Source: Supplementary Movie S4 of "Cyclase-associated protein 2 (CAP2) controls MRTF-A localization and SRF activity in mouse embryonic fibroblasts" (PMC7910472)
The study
The authors compare immortalised fibroblasts from CAP2 knockout mouse embryos with those from control littermates (CAP2+/+). They ask whether CAP2 matters for actin, for the actin-sensitive protein MRTF-A (a coactivator of the transcription factor SRF), and for SRF activity.

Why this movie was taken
It is the control-cell example in the serum-stimulation experiment; a companion movie shows knockout cells. The cells stably carry GFP-tagged MRTF-A (green, label 'MRTF-A-GFP'), switched on with doxycycline 24 h before imaging. They were kept in low serum (0.3%) for 48 h, then 20% fetal calf serum was added under the microscope; the label '+ serum' marks when. Single panel, live confocal imaging, 63x oil objective, 37 °C. There is no other marker. The printed clock runs from 0 to 1230 s over 83 frames, so about 15 s per frame if evenly spaced. No scale bar is visible in the frames supplied.

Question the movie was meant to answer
Does the distribution of MRTF-A-GFP within control cells change after serum is added, and if so, how and when?

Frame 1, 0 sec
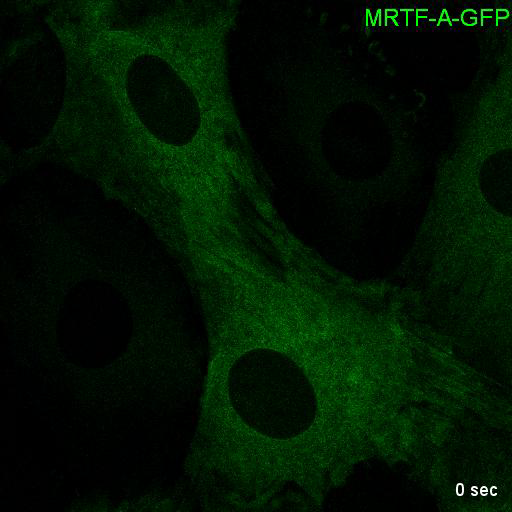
These fibroblasts are resting in low serum and hold MRTF-A in the cytoplasm, the state expected when monomeric actin (G-actin) is plentiful. From other work, G-actin binds MRTF-A's RPEL motifs, masking its nuclear import signal and favouring export, so cytoplasmic residence usually reflects a balance of continual shuttling. Serum lipids such as LPA activate RhoA, which drives filament assembly through formins and restrains cofilin through ROCK and LIM kinase. As G-actin is consumed, MRTF-A is released, accumulates in the nucleus and joins SRF on target genes, many encoding cytoskeletal proteins. The experiment tests whether control cells make this switch and how fast; CAP2, which acts on actin turnover, could influence the monomer pool.

Before serum, MRTF-A-GFP fills the cytoplasm of the two strongly expressing cells and stops sharply at their oval nuclei, which are nearly empty. Dimmer neighbours also exclude it from their nuclei, so the resting state does not depend on one expression level, which probably varies with transgene induction. Long streaks in the spread cytoplasm follow the cells' long axes and may mark stress fibres or the spaces between them, but without an actin marker neither this nor the G-actin level can be read directly.

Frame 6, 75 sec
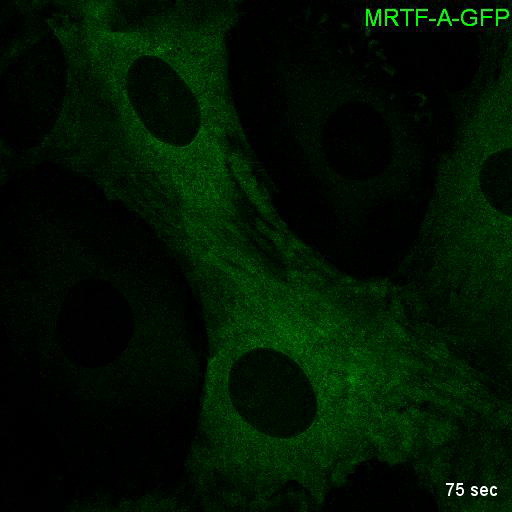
The resting state holds: MRTF-A stays cytoplasmic in every cell, and its nuclear level does not rise over these 75 s. The '+ serum' label has not appeared, so this is still the unstimulated baseline. Both bright cells keep nearly empty nuclei with sharp borders, and the dimmer neighbours also show no entry. Repeated laser exposure and handling on the stage have therefore not triggered visible accumulation so far, which makes a later rise easier to attribute to serum.

A steady distribution does not mean static molecules. In other fibroblasts, blocking the exporter Crm1 makes MRTF-A build up in the nucleus even without serum, so export probably balances slow import here too; this movie cannot show those fluxes. The streaks along the concave cell edge and in the spread cytoplasm shift slightly, which could be slow cytoskeletal remodelling or a small focus change.

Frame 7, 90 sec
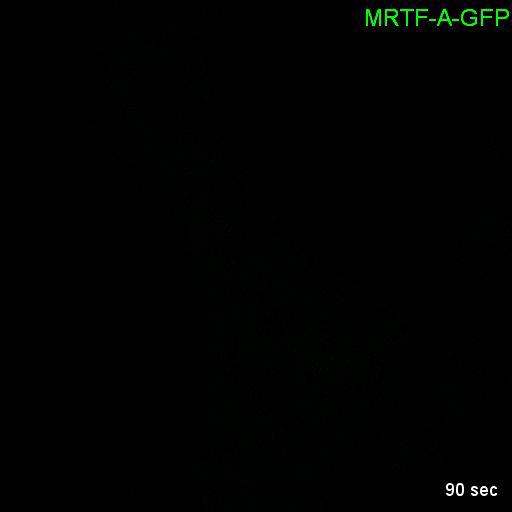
The cells have almost certainly not lost their MRTF-A. The signal collapses in all of them at once within 15 s, far too fast for protein turnover, and nuclear import would move the signal rather than abolish it. Lost focus or an interruption of imaging, perhaps from handling while serum is added, is the likelier cause, although the '+ serum' label is not yet shown and this frame cannot date the addition.

The faint remaining signal still follows the body of the large, strongly expressing cells and is weaker over the lower cell's nucleus, so nothing suggests that MRTF-A has entered. It is too weak to compare nucleus with cytoplasm reliably, and the dim neighbours cannot be read at all. The 75 s frame therefore remains the last dependable baseline. Any early signalling from RhoA to actin would be invisible here; MRTF-A's next readable position must come from frames with the signal restored.

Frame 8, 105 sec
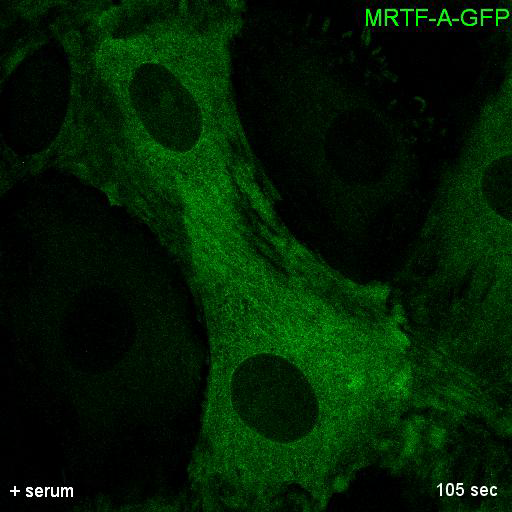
The cells now have serum, but MRTF-A has not yet left the cytoplasm in appreciable amounts. With the '+ serum' label showing, the signal again fills the cytoplasm and stops sharply at the nuclei of both bright cells and their dimmer neighbours. It returns stronger than before: the bright cells' cytoplasm is about 40% brighter than at 75 s, and the faint nuclear signal roughly doubles. A changed focal plane or altered imaging conditions after the interruption is likelier than new protein in 30 s, so nucleus-to-cytoplasm ratios are safer than raw brightness. Those ratios have risen only from about 0.2 to 0.3 in the bright cells, which could be out-of-focus haze or the very first entry. The recovery itself confirms that the 90 s darkness was an interruption, not loss of protein.

A lag is expected: serum must mix, lipid receptors must activate RhoA, and filament assembly must then draw down G-actin before MRTF-A is released. Signalling may already be under way unseen. The small curled, MRTF-A-containing structures at a dim neighbour's margin were there before serum, so they are not a response to it.

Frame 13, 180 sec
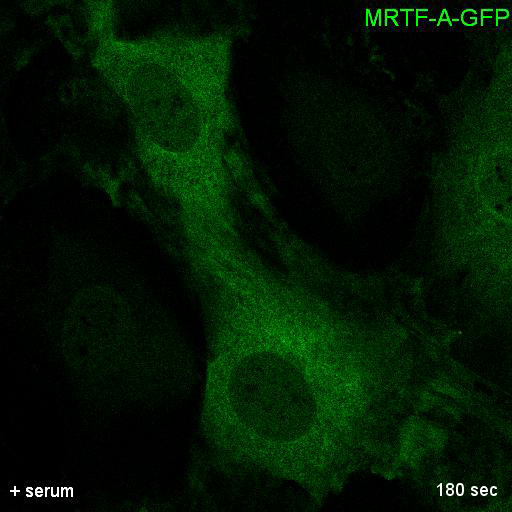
MRTF-A is now entering the nuclei, and in the dim neighbours the rise is already clear by 120–135 s, within about 15–45 s of the serum label. Empty nucleoplasm fills while small dark spots, probably nucleoli, stand out inside it; this contrast argues that the signal is truly nuclear rather than cytoplasm above or below the nucleus. Serum has probably driven enough actin assembly to free MRTF-A from G-actin, favouring import and weakening export, though the movie cannot separate these fluxes.

The cells respond at different speeds. Two dim neighbours' nuclei nearly match their cytoplasm by 165 s and exceed it by about a quarter to a third at 180 s. The moderately expressing cell at the edge nearly equalises by 165–180 s. The two strongly expressing nuclei fill only partly, to about 0.6 of the cytoplasmic level in the upper and 0.5 in the lower. Heavy MRTF-A expression might slow equilibration. The small difference between the two bright nuclei is weak evidence for uneven signalling, especially as no clear border separates them and a shared, binucleate cell is not excluded.

Signal also fades from the thin cell margins, which could reflect contraction toward the cell body or a focus shift.

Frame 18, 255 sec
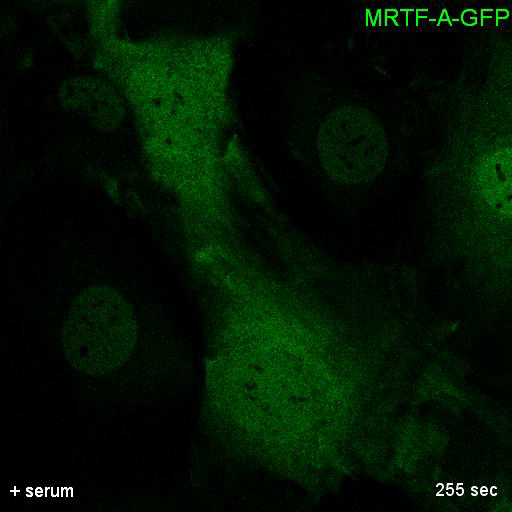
Every readable nucleus is now gaining MRTF-A, and the dimmer cells have fully reversed their resting distribution. Their nuclei rise above the cytoplasm from about 180–195 s and hold about three times its signal by 255 s. The moderately expressing cell at the edge follows, becoming strongly nuclear by about 240 s. The two brightest only reach parity, the upper at about 225–240 s and the lower at about 255–270 s, leaving mainly nucleolus-like dark spots to mark their nuclei. The rise in nuclei as cytoplasm darkens fits transfer of existing protein, although the whole field also loses about a third of its signal from 105 s, so not all of the cytoplasmic dimming need be transfer.

MRTF-A-GFP is too large to diffuse freely through nuclear pores, so even parity implies active import, probably with export reduced as G-actin falls. The brightest cells started with about five times more cytoplasmic signal, but their nuclei have gained only about twice as much since 105 s. That would fit limited import capacity, though uneven signalling remains possible. Cytoplasmic depletion may also contribute to the continued fading at thin margins, alongside contraction or a focus shift.

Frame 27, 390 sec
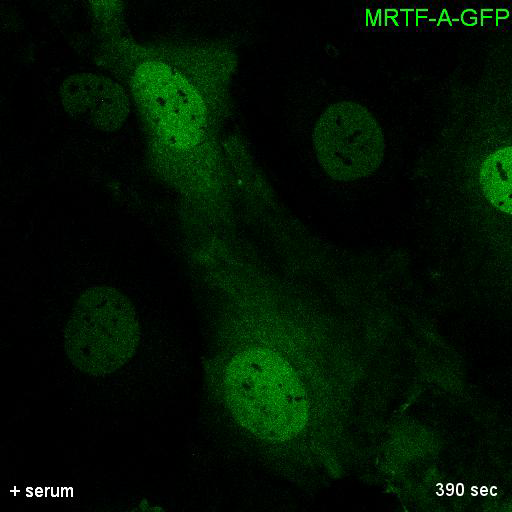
The two strongly expressing cells now pass parity and concentrate MRTF-A in their nuclei, so all the clearly readable control cells have reversed their resting distribution within about 5 min of serum. The upper nucleus rises above its cytoplasm by about 270–300 s. The lower one follows by about 300–330 s, and by 390 s both hold about twice the surrounding signal. Their cytoplasm dims as the nuclei brighten, which again favours transfer of existing protein.

Accumulation beyond parity means that import still outpaces export, or that MRTF-A is retained inside. Known contributors include loss of nuclear G-actin, which weakens Crm1-dependent export, and binding to SRF on chromatin, but neither is visible here. The dim neighbours are not yet at plateau: two of their nuclei brighten by a further 30–50% while their cytoplasm nearly empties. The bright cells keep a cytoplasmic pool, consistent with limited import capacity.

Bright arcs appear at cell margins from about 315–330 s. One lies on a neighbour's edge beside the lower bright cell and changes shape but is still there at 390 s; ruffling is likely, a retracting edge possible.

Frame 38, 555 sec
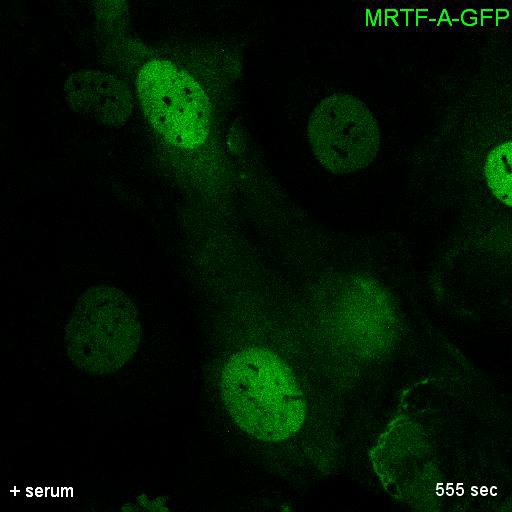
Import still outpaces export in the two strongly expressing cells. Their nuclei brighten by about a fifth as their cytoplasm dims, and by about 7.5 min of serum the lower cell has caught up with the upper in nuclear-to-cytoplasmic contrast. The dim neighbours' nuclei are slowing, gaining only about 5–10% or holding level. This fits an approach to plateau in cells whose small cytoplasmic pool is nearly used up, while larger pools keep draining.

The cell periphery is also remodelling. Near the lower bright cell, the neighbour's arc is joined from about 405 s by a scalloped, MRTF-A-containing rim that lengthens and persists. Serum-driven ruffling, which in other fibroblasts involves Rac and Arp2/3, is likely; the rim may simply be thicker cytoplasm rather than recruited MRTF-A.

A blurred mound also grows from about 435–450 s beside the lower cell. Without a sharp border or clear nucleolar spots, it could be thickening cytoplasm or an out-of-focus nucleus, so it should not be counted as import.

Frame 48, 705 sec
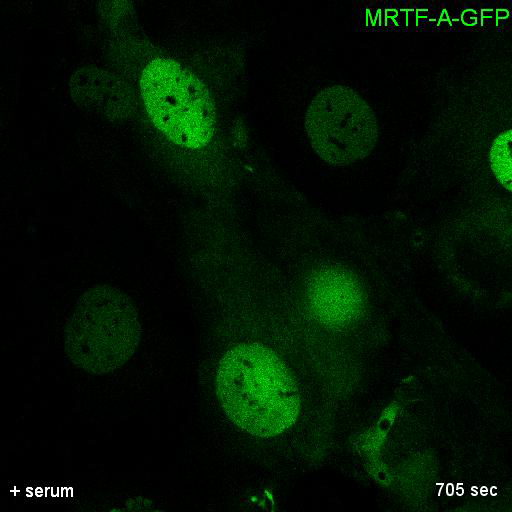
MRTF-A accumulation has slowed but not stopped about 10 min after serum. Both strongly expressing nuclei gain a further 10% or so over these 150 s, about half the pace of the preceding interval, and the upper cell's cytoplasm still dims slightly, so import probably still exceeds export. The dim neighbours have levelled off: two nuclei change by no more than about 5%, and no export is visible.

The cell surface is changing faster. The scalloped rim of the neighbour beside the lower cell thickens by about 585–600 s into a strand of MRTF-A-containing cytoplasm around round, dark holes, and a small ring appears elsewhere by about 675 s. These are probably macropinosomes, fluid-filled vacuoles that ruffles enclose, though no fluid tracer confirms uptake. In other mouse embryonic fibroblasts, growth factor (PDGF) makes ruffles close into macropinosomes in this way (PMC4689489).

The mound spreads until about 630 s, with small bright spots at its edge, then contracts into a smaller, brighter dome by 705 s. Such rapid reshaping makes an out-of-focus nucleus unlikely. A closing circular dorsal ruffle gathering thick cytoplasm is one possibility; local contraction or bulging is another.

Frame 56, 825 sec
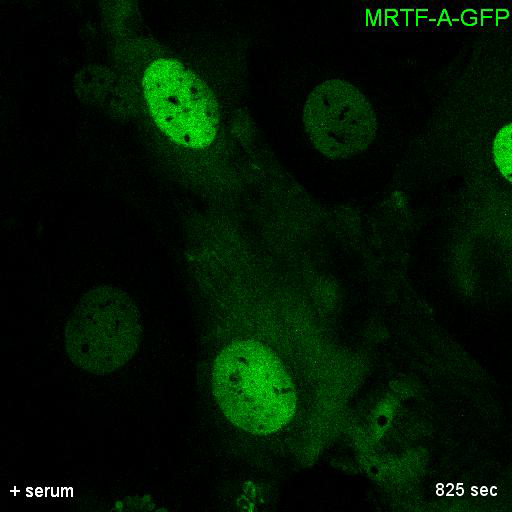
MRTF-A stays concentrated in the nuclei 12 min after serum, and the two strongly expressing nuclei still gain about 8–13% over these 2 min. The cytoplasm around the lower one also brightens, by about a third, and shows fine streaks. Export cannot explain both rising together; a slightly lower focal plane, cytoplasm spreading back or new synthesis from the induced transgene is likelier. The dim neighbours' nuclei do not share the gain, so it is not a uniform change in imaging. The dim nucleus beside the upper cell fades further, but it may be leaving the focal plane.

The mound shrinks steadily from about 720 s and is nearly gone by 825 s. Collapse of a dorsal ruffle or bulge, returning its cytoplasm to the cell, would fit, but a focus shift could contribute. From about 735 s a single tiny spot without signal persists near its centre as it shrinks, possibly a small vesicle left by a closing ruffle.

Other surface activity continues. The two dark holes in the neighbour's strand persist, and grow somewhat, as the strand broadens and dims; internalised macropinosomes would do this. Near the lower edge, bright ruffle-like streaks give way to a cluster of small rings, suggesting that ruffles there are closing into vesicles.

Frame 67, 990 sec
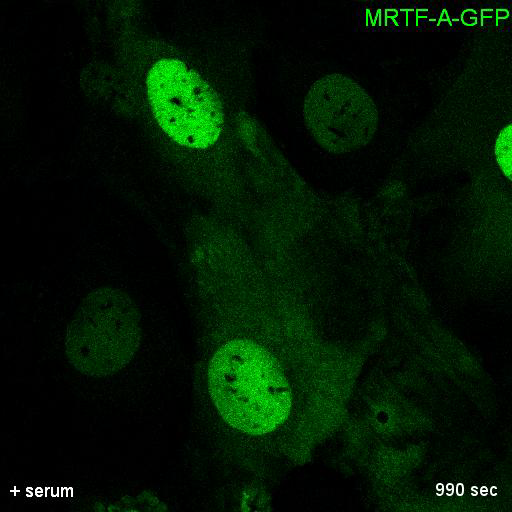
The control cells keep MRTF-A in their nuclei 15 min after serum, and the strongly expressing nuclei are still brightening, by about 14% in the upper and 9% in the lower over this interval. Their surrounding cytoplasm brightens only slightly, by 5–10%, so it is not visibly feeding the nuclei. The extra nuclear signal could be continued retention with newly made MRTF-A, protein drawn from cytoplasm outside the focal plane, or a slow focus shift. The dim neighbours stay strongly nuclear but do not gain. A sustained low G-actin level would explain the retention, although binding to chromatin could contribute.

The cell surface has not settled either. Along the concave margin beside the upper bright nucleus, a faint patch sharpens by 855 s into a folded, MRTF-A-containing ridge. It lengthens along the edge through 900–960 s, then softens but remains at 990 s. A ruffle or a fold of contracting margin is likely; the extra signal probably reflects thicker cytoplasm rather than recruitment.

In the neighbour beside the lower cell, the larger dark vacuole stays round and grows by about a quarter in area, while the smaller one becomes oval and is lost at about 960 s as the strand around them fades. If these are macropinosomes, the lost one may have shrunk, fused or moved out of focus.

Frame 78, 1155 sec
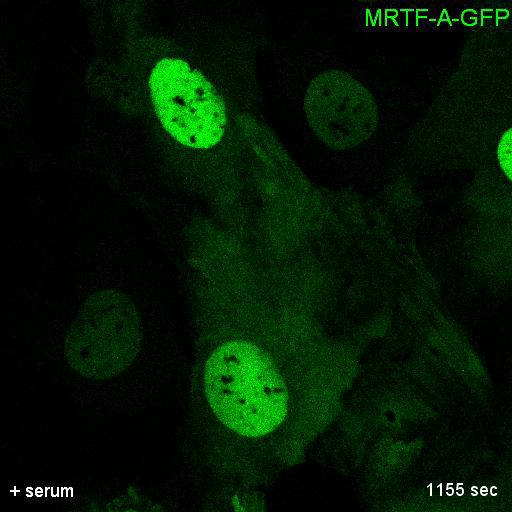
The control cells still hold MRTF-A in their nuclei about 17.5 min after serum, with no wave of export. Both strongly expressing nuclei gain about another 6–7%, the slowest rise so far, while their cytoplasm stays level. The dim neighbours stay nuclear, though two of their nuclei lose a few per cent as their faint cytoplasm brightens, which could be focus, bleaching or slight export. The response therefore outlasts the first few minutes of signalling. This is what a lastingly low G-actin level would produce, though the movie does not measure it.

The cytoplasm is becoming more linearly organised. The folded ridge beside the upper bright nucleus gives way to thin streaks parallel to the concave margin, and similar streaks become clearer along the outer edge of the neighbour beside the lower bright cell. They may outline stress fibres assembling under RhoA, which would fit G-actin consumption, but a slightly lower focal plane could also reveal existing ones.

In that neighbour, the remaining vacuole becomes oval from about 1050 s and loses roughly a sixth of its area by 1155 s. A macropinosome losing fluid or being squeezed by surrounding cytoplasm would do this, although drift out of focus remains possible.

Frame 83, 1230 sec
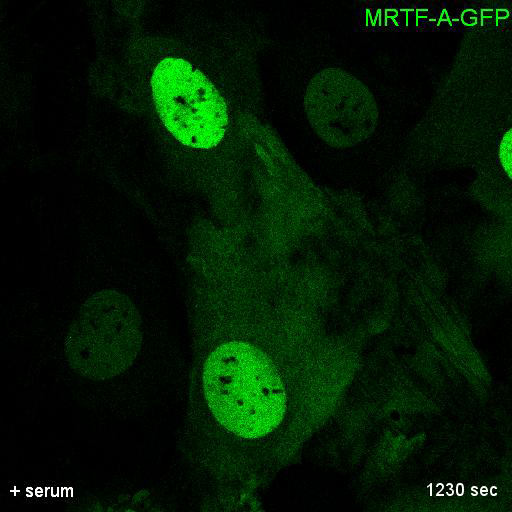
The control cells end the movie with MRTF-A still nuclear, about 19 min after serum. The bright nuclei change by no more than about 2% over this last stretch, their first real plateau. The dim ones remain outlined with dark nucleolus-like spots, though slightly dimmer, and the cytoplasm around the lower bright nucleus brightens a little without its nucleus losing signal. Serum has therefore shifted the import-export balance in every readable cell: the rise in dim nuclei began within about 45 s of the serum label, cells reversed their distribution in about 1–3 min, dim nuclei levelled off by about 10 min, and bright nuclei rose more and more slowly to about 17 min. Lasting G-actin depletion, perhaps with chromatin binding, probably sustains this. Nuclear position alone does not show SRF activation, and CAP2's contribution requires the knockout comparison.

The cytoskeleton is probably still remodelling. Streaks beside the upper bright nucleus persist, and those along the neighbour's outer edge sharpen, which supports stress-fibre bundles, although a small focus change remains possible. In that neighbour, the last vacuole is still present at 1230 s, rounder again and slightly smaller than at 1155 s. The patch beside it becomes more folded, consistent with continued ruffling.

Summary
MRTF-A shuttles continually between cytoplasm and nucleus, and from other work its position follows the supply of G-actin, which masks its import signal and favours Crm1-dependent export (PMC4963197). The starved control fibroblasts held MRTF-A in the cytoplasm through the readable baseline (0–75 s). After a brief loss of image at 90 s, the serum label was present by 105 s and the signal returned brighter, with nuclei still nearly empty. Serum probably activated RhoA and drove actin assembly, freeing MRTF-A. Nuclear signal in dim cells was rising by 120–135 s and exceeded their cytoplasm by 180 s; the two brightest nuclei reached parity at about 225–270 s and stood above their cytoplasm by 270–330 s. Cytoplasm dimmed as nuclei brightened, which points to transfer of existing protein, although the whole field also faded early on. Dim nuclei levelled off by about 600 s. The bright ones kept rising, by a further 41% (upper) and 26% (lower) after 705 s, and flattened only near 1155 s. Some cytoplasm brightened too during that late rise, so focus or new synthesis may contribute. No export wave followed, although dim nuclei lost up to about a tenth, and one about a third, of their signal. Margins meanwhile ruffled, formed vacuoles and developed streaks.

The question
Yes: MRTF-A-GFP moves from cytoplasm to nucleus, and this movie answers that clearly for these control cells. Frames at 0 and 105 s show nuclear exclusion, 180 s shows parity passed in dim cells, 390 s shows reversal in bright ones, and 1230 s shows retention. The onset comes within about 45 s of the serum label in dim cells, and reversal takes about 1–3 min depending on the cell. How the shift happens is only partly answered, because G-actin, import, export and SRF activity are not visible. In the companion knockout movie, three nuclei also start empty and pass parity about 135–150 s after their serum label, much as the bright control nuclei do. The shift itself therefore does not require CAP2, but one movie each cannot reveal differences in resting level, speed or SRF output.

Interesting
1. Dim cells reverse before the brightest ones. The bright cells began with about five times more cytoplasmic signal, yet by 255 s their nuclei had gained only about twice as much, as expected if import saturates; uneven signalling is the alternative. The order is clear, but the cells are few, and the two bright nuclei may even share one cell, because no clear border separates them. Regressing half-times on expression across many cells, at graded doxycycline doses, would test this.

2. Nuclei shift by roughly a third to half their width, and in different directions: the two bright nuclei move oppositely and one dim nucleus moves another way. Stage drift alone cannot explain this. In other starved fibroblasts, at a wound edge, LPA repositions nuclei through actin flow (PMC8043254). I am fairly sure of the movement, not the mechanism. Nuclear and actin markers, fixed reference beads, and myosin or LINC-complex disruption would test it.

3. Ruffle-like rims precede round, signal-free vacuoles, suggesting serum-induced macropinocytosis, which growth factor triggers in other mouse embryonic fibroblasts (PMC4689489). I am moderately confident. The larger vacuole grew until about 1020 s, turned oval, lost about a third of its area and persisted to 1230 s; a smaller one vanished at about 960 s. Fluorescent dextran uptake with a membrane marker, with and without a macropinocytosis inhibitor such as EIPA, would test it.

